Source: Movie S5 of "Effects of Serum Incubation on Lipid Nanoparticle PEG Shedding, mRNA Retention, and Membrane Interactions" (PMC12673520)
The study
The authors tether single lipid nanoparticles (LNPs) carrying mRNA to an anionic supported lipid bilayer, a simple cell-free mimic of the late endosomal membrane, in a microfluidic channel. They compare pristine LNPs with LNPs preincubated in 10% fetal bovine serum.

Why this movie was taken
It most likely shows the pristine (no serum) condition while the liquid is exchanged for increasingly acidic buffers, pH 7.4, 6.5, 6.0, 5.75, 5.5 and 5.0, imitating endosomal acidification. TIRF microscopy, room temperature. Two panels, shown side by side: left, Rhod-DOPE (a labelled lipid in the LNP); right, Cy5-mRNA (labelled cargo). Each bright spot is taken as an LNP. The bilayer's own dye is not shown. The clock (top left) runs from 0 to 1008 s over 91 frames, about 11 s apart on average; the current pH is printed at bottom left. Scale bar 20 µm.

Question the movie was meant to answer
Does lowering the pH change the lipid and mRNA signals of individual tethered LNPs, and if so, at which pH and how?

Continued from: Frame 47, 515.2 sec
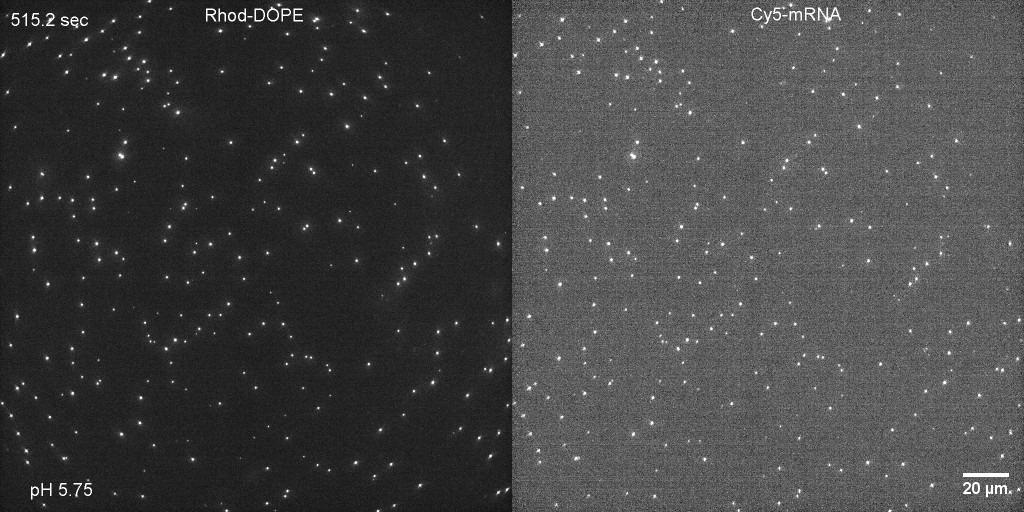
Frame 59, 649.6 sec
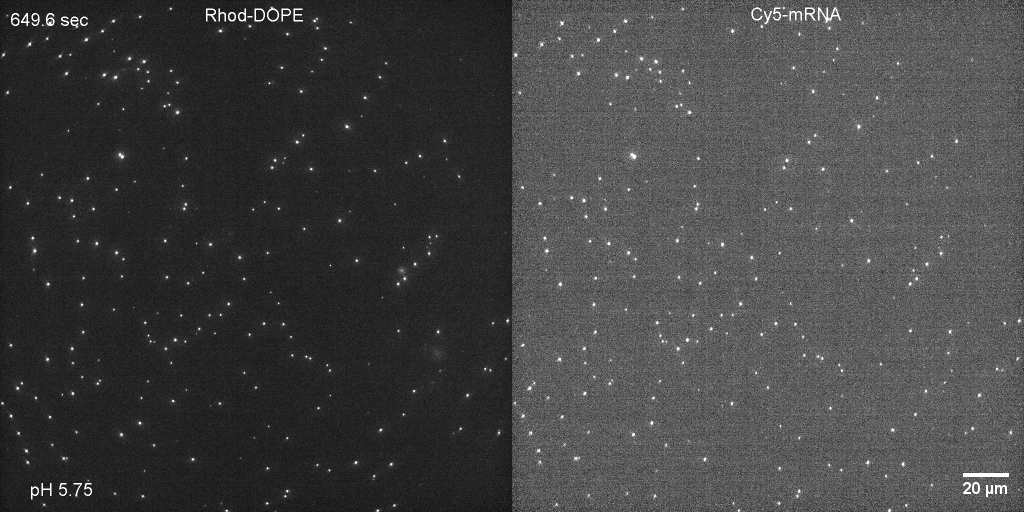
LNP fusion is now sustained at pH 5.75: since this pH began, about a fifth of the particles have lost their lipid, bright ones included. The pace is highest in the first minute, at roughly four to eight per interval, then two to five, as if the most susceptible particles go first. Several are caught as rounded Rhod-DOPE patches. Two are caught now: each is a compact point at 627.2 s, but by 649.6 s a patch occupies its exact site while neighbours stay sharp.

Cargo usually goes as well, but not always at the same moment. The wider patch still has a Cy5-mRNA point at about two thirds of its former strength. Across the events, mRNA typically falls to about a quarter within the next frames, and about a third of the particles keep more than that. Those that leave a faint lipid point tend to keep the most mRNA, so residual ionizable lipid probably holds it.

Survivors remain about as bright, which argues against bleaching and suggests that each particle crosses its own threshold. They no longer drift at all, as expected if protonated lipid binds them to the anionic bilayer at several points, although slower liquid flow could look the same.

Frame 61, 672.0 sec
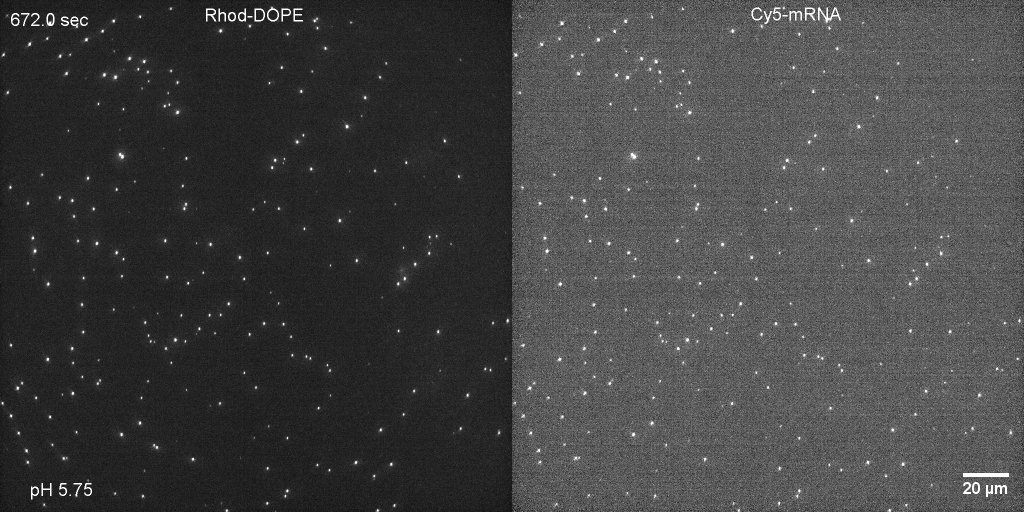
Fusion continues at pH 5.75, and this interval shows that lipid mixing can precede cargo loss. The wider Rhod-DOPE patch has almost dispersed by 660.8 s. Its Cy5-mRNA point, still clear at 649.6 s, falls to a quarter by then and is gone by 672 s. The smaller patch dims but remains among sharp neighbours through 672 s, holding a lipid point and a mRNA point that keeps most of its former strength. The different lifetimes could reflect lipid draining slowly from a remnant, or local differences in bilayer fluidity.

Some mRNA therefore probably stays bound to residual ionizable lipid after the particle's lipid begins to spread. Its later loss could mean escape into the liquid or thin spreading along the membrane.

Two more anchored LNPs change by 672 s. One loses both labels, leaving at most a very faint lipid haze; fast fusion is likely, but detachment remains possible. The other loses its lipid yet keeps an mRNA point at about half strength, so that particle did not simply detach. Most other LNPs stay in place and loaded, so the response has not become a synchronous collapse.

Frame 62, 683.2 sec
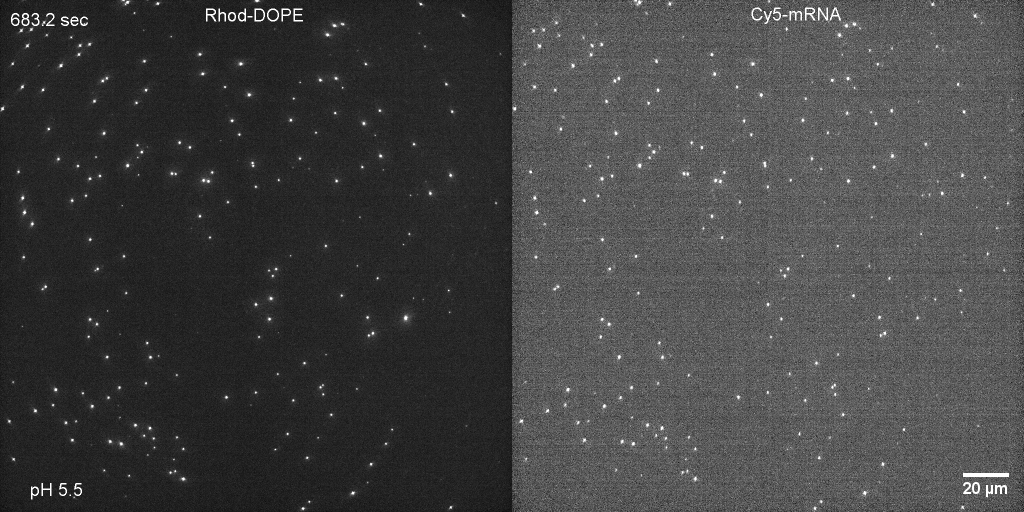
The LNPs that have reached pH 5.5 still include many compact, loaded particles, so the sustained fusion at pH 5.75 has not emptied the bilayer. Nearly all of the brighter Rhod-DOPE points have a Cy5-mRNA partner, and no broad lipid patch lies between them.

The view has moved about 160 µm along the channel, but more than a quarter of it overlaps the previous one. There 42 of 43 particles reappear in place, so the step itself removes almost none of them.

The population is thinner: about 190 lipid points against about 250 at the start of pH 5.75. Newly viewed areas are as sparse as the watched strip, at about 114 and 120 particles per equal area. That is the depletion expected if particles outside the view lost their lipid at pH 5.75 as well, and it gives no sign that illumination hastened fusion in watched fields. Uneven starting density cannot be excluded. The remaining LNPs are probably a more resistant subset, needing further ionizable-lipid protonation.

The brightest lipid particle has only a weak mRNA partner, suggesting an aggregate or a cargo-poor particle, and its glow has no history.

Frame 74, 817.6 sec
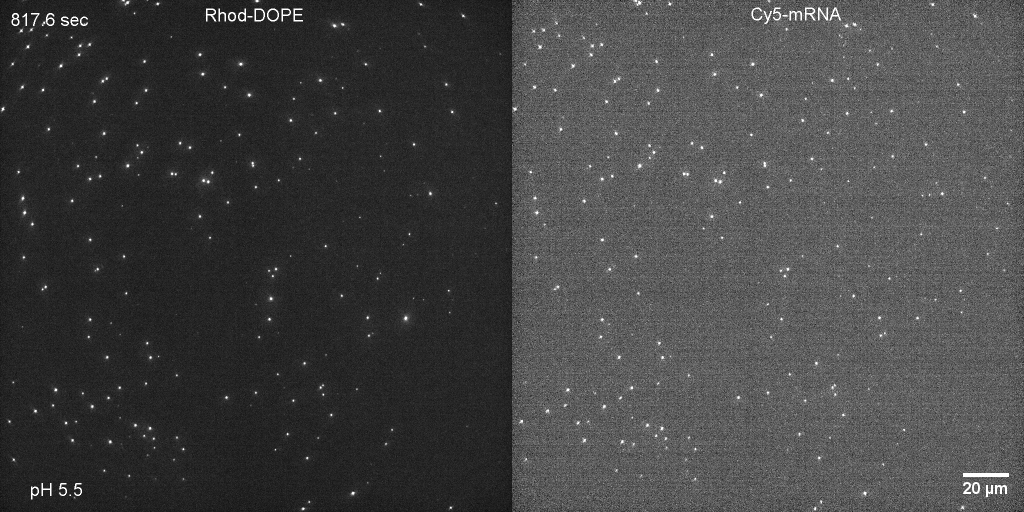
Fusion continues at pH 5.5 as staggered, single-particle events rather than a collapse of the population. About an eighth of the LNPs lose most of their Rhod-DOPE over 134 s, mostly in the first 70 s. In the hardest-hit neighbourhood, about half a dozen of roughly a dozen bright particles fade or vanish, while those between them stay equally bright, so bleaching cannot explain it. Two are caught in the act at 739.2 s: rounded lipid patches surround the sites of particles that were compact one frame earlier, and both patches are gone by the next.

The striking change is in the cargo. About seven in ten of the particles that lose lipid keep a compact Cy5-mRNA point, typically at half to two thirds of its former strength and often for minutes, beside a very faint lipid point. At pH 5.75 only about a third did so. More strongly charged residual lipid probably holds the mRNA to the remnant or the bilayer, so lipid transfer is not the same as release. A few lose both signals together.

The survivors do not drift. The loss is slower than at pH 5.75, despite presumably greater protonation, which fits a resistant subset with each particle having its own threshold.

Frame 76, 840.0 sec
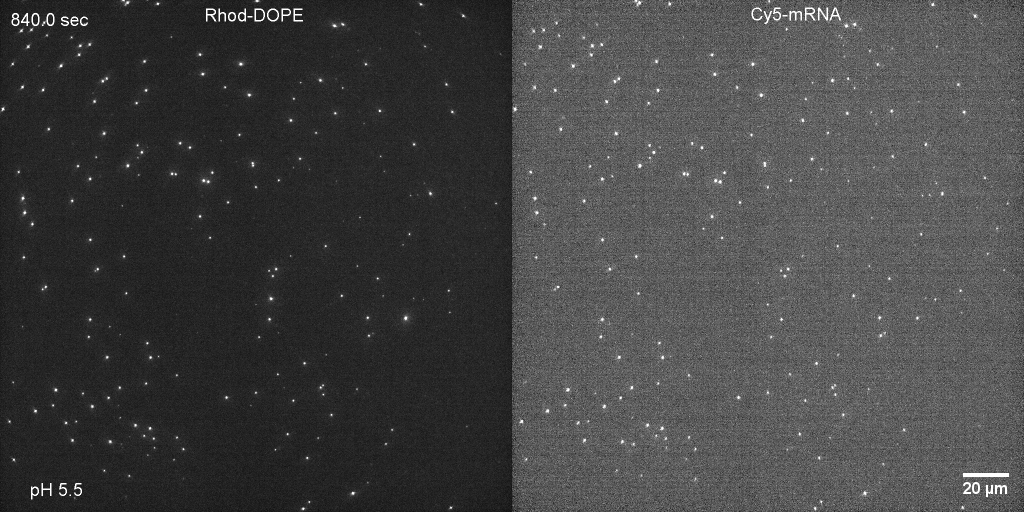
One more LNP fuses while the population is otherwise nearly quiet at pH 5.5. In the left-hand cluster an anchored particle, compact at 817.6 s, is replaced at 828.8 s by a faint, rounded lipid haze around a very faint point, and the haze is gone by 840 s. Its Cy5-mRNA point stays at about 60% of its former strength, so lipid has entered the bilayer while much of the cargo remains at the site. Almost every other particle keeps its site, its Rhod-DOPE and its Cy5-mRNA partner. Losses at this pH therefore come sporadically, as expected if the most susceptible particles have already gone.

Beside one bright particle, dim lipid points hold their positions, and at least two have an mRNA point stronger than their faint lipid would suggest. They were already dim when this pH began, so they did not lose their lipid during pH 5.5. They could be small intact LNPs, or particles that drained earlier and whose charged residual lipid still binds cargo.

Drift remains absent even among dim particles, which does not separate multipoint binding from weak flow. The next test is whether pH 5.0 destabilizes these survivors.

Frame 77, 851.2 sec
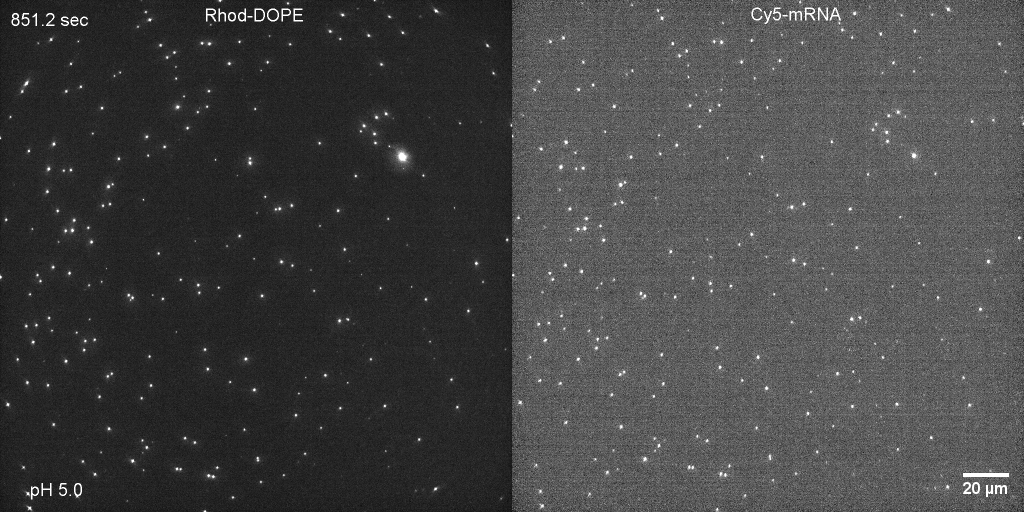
The LNPs that have reached pH 5.0 still include many compact, loaded particles: nearly all of the brighter Rhod-DOPE points have a Cy5-mRNA partner, and no lipid patches spread between them. Even the strongest protonation in this series has not caused mass fusion by its first frame. The view has moved about 130 µm along the channel, so some two fifths of it overlaps the previous field. In that part 69 of 74 particles are still in place, so most pH 5.5 survivors also withstand the step to pH 5.0.

There are about 200 lipid points, against about 180 at 840 s and about 250 at the start of pH 5.75. The newly viewed area is somewhat denser than the watched one, but the numbers are too small to say whether illumination or uneven starting density matters.

One particle far outshines the rest in Rhod-DOPE, with a glow roughly 10 µm wide, but its mRNA signal is ordinary. It is probably a lipid-rich aggregate; its glow may be optical spread from so bright a source, and without a history is no evidence of fusion.

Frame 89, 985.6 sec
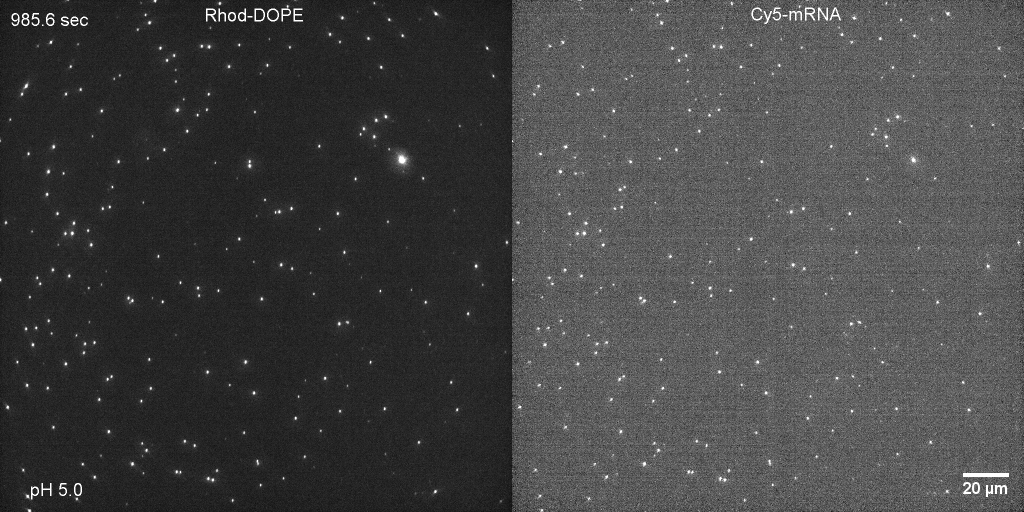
About five LNPs lose most of their lipid at pH 5.0, only some 3% of the population, so most resist even this strongest protonation. All five probably fuse, and all five keep a compact Cy5-mRNA point at the site. One goes by 862.4 s in a diffuse lipid glow. A second swells at 884.8 s into a patch that stays in place, fading slowly through 985.6 s, as lipid draining from a remnant should and floating material should not. A third becomes a rounded patch at 896 s, gone one frame later, and its mRNA falls to about a third over the next frames.

In the arc beside the brightest lipid particle, another LNP dims from 918 s and loses most of its Rhod-DOPE by 940.8 s, while its mRNA stays nearly unchanged through that drop. A fifth widens at 952 s and is reduced to a faint point by 963.2 s, keeping about three quarters of its mRNA. Losing lipid therefore does not mean immediate mRNA release; strongly charged residual lipid probably holds the cargo.

Fewer are lost than over a similar time at pH 5.5, which favours a resistant subset. The brightest particle's glow does not widen, supporting an aggregate rather than fusion.

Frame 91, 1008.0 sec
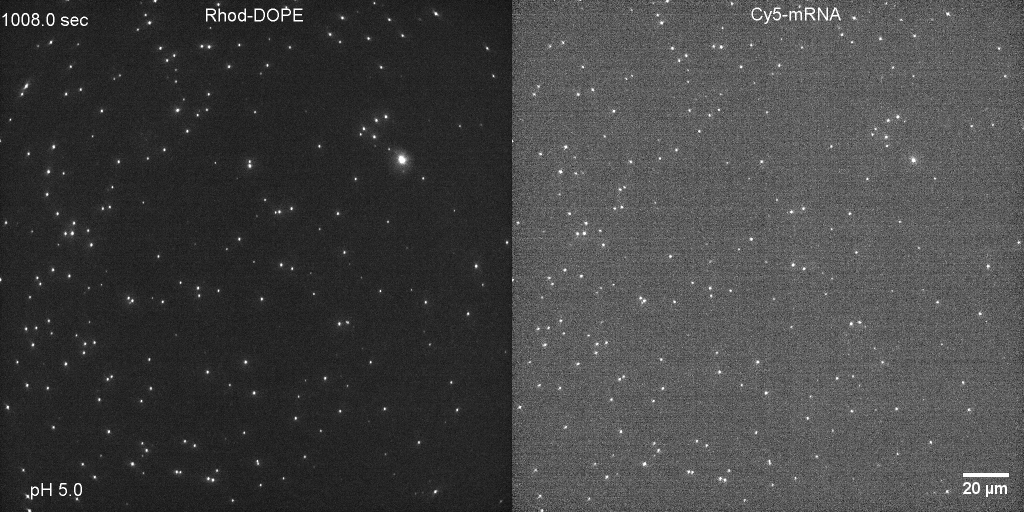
The LNPs that survived to this point are essentially stable at pH 5.0: over the last 22 s nearly every one keeps its site, its Rhod-DOPE and its Cy5-mRNA partner, and no particle clearly turns into a lipid patch. The arc particle that lost most of its lipid still shows a faint Rhod-DOPE point with an mRNA point that has hardly weakened since the loss, so its remnant retains cargo and is not emptying. Beside one pair, a very faint, diffuse Cy5-mRNA patch fades. It could be cargo spreading along the membrane, but it is too near the noise to count.

Across the series, acidification did change individual particles: lipid loss was rare at pH 6.5, more frequent at 6.0 and most evident at 5.75, then declined at 5.5 and 5.0. In the last two steps most particles that lost lipid kept a compact mRNA point, so lipid transfer and cargo release are separate steps. A threshold that differs between particles, probably set by ionizable-lipid protonation and packing, explains the staggered losses best. Moving, only partly overlapping fields and accumulating time in acid prevent a true dose–response reading.

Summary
Tethered LNPs carry mRNA packed with ionizable lipid. Acid should protonate this lipid, draw it to the anionic bilayer and favour fusion. At pH 7.4 (0–157 s) the particles stayed loaded; about half slid in a shared direction, the fast ones at about 0.2 µm/s, probably dragged by flow through a fluid membrane. At pH 6.5 (168–325 s) at least four of about 245 probably fused. At pH 6.0 (336–493 s) at least thirteen (about 5%) lost their lipid and drift died away. At pH 5.75 (504–672 s) losses began within about 11 s and reached about 22%. At pH 5.5 (683–840 s) about 12% were lost, and at pH 5.0 (851–1008 s) about 3%. Lipid points numbered about 260 at the start and 200 at the end, and many still carried both labels. The view moved along the channel at each step; from pH 6.0 on, neighbouring views overlap, and nearly every particle in the overlap survived the step itself.

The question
Yes, for a minority of particles. Compact Rhod-DOPE points became short-lived patches, faint remnants or nothing, first at pH 6.5 (from 212.8 s), more often at pH 6.0, and most at pH 5.75. Cy5-mRNA responded differently: it usually fell to about a quarter at pH 5.75, but to only about half to two thirds in most events at pH 5.5, and it stayed visible in all five at pH 5.0. Events were staggered, suggesting particle-specific thresholds. Exposure time accumulates and susceptible particles are used up, so no true dose–response follows. Loss of both signals without a patch could be detachment, and loss of an mRNA spot does not prove release into the liquid.

The study's companion movie with the same pH steps responds much more strongly, losing about 60% of its lipid spots during pH 6.0 and most of the rest at 5.75. Neither movie's frames name the serum condition. In earlier work about 54% of serum-free LNPs fused at pH 6.0 on a porous support [PMC11363135], and serum shifted LNP disintegration to lower pH [PMC9798854], so the assignment of this movie as pristine should be treated as uncertain.

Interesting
First, lipid and cargo part company. From pH 6.5 on, particles that lost their lipid often left a compact mRNA point, most of all where a faint lipid point remained, and more often at lower pH. Residual charged lipid probably holds mRNA at the membrane; earlier work likewise found part of the mRNA still bound after fusion [PMC11363135]. The pattern is fairly certain, the cause is not; labelled ionizable lipid, faster imaging and a salt or polyanion wash could test it.

Second, drift died away before most fusion. Particles faster than 0.03 µm/s fell from about half at pH 6.5 to about 7% by the end of pH 6.0, and essentially to none at pH 5.75. Protonated lipid may bind particles at several points before fusing. The slowing is clear, the cause is not; monitor flow with inert tethered beads and test neutral bilayers.

Third, bright particles beside fusing neighbours persisted even at pH 5.0, so a resistant subset probably exists, perhaps differing in composition or tethering. At pH 5.5 newly viewed areas were as sparse as watched ones, so light is probably not the main driver. Follow one field through all steps, vary illumination, and reverse the pH to 7.4.

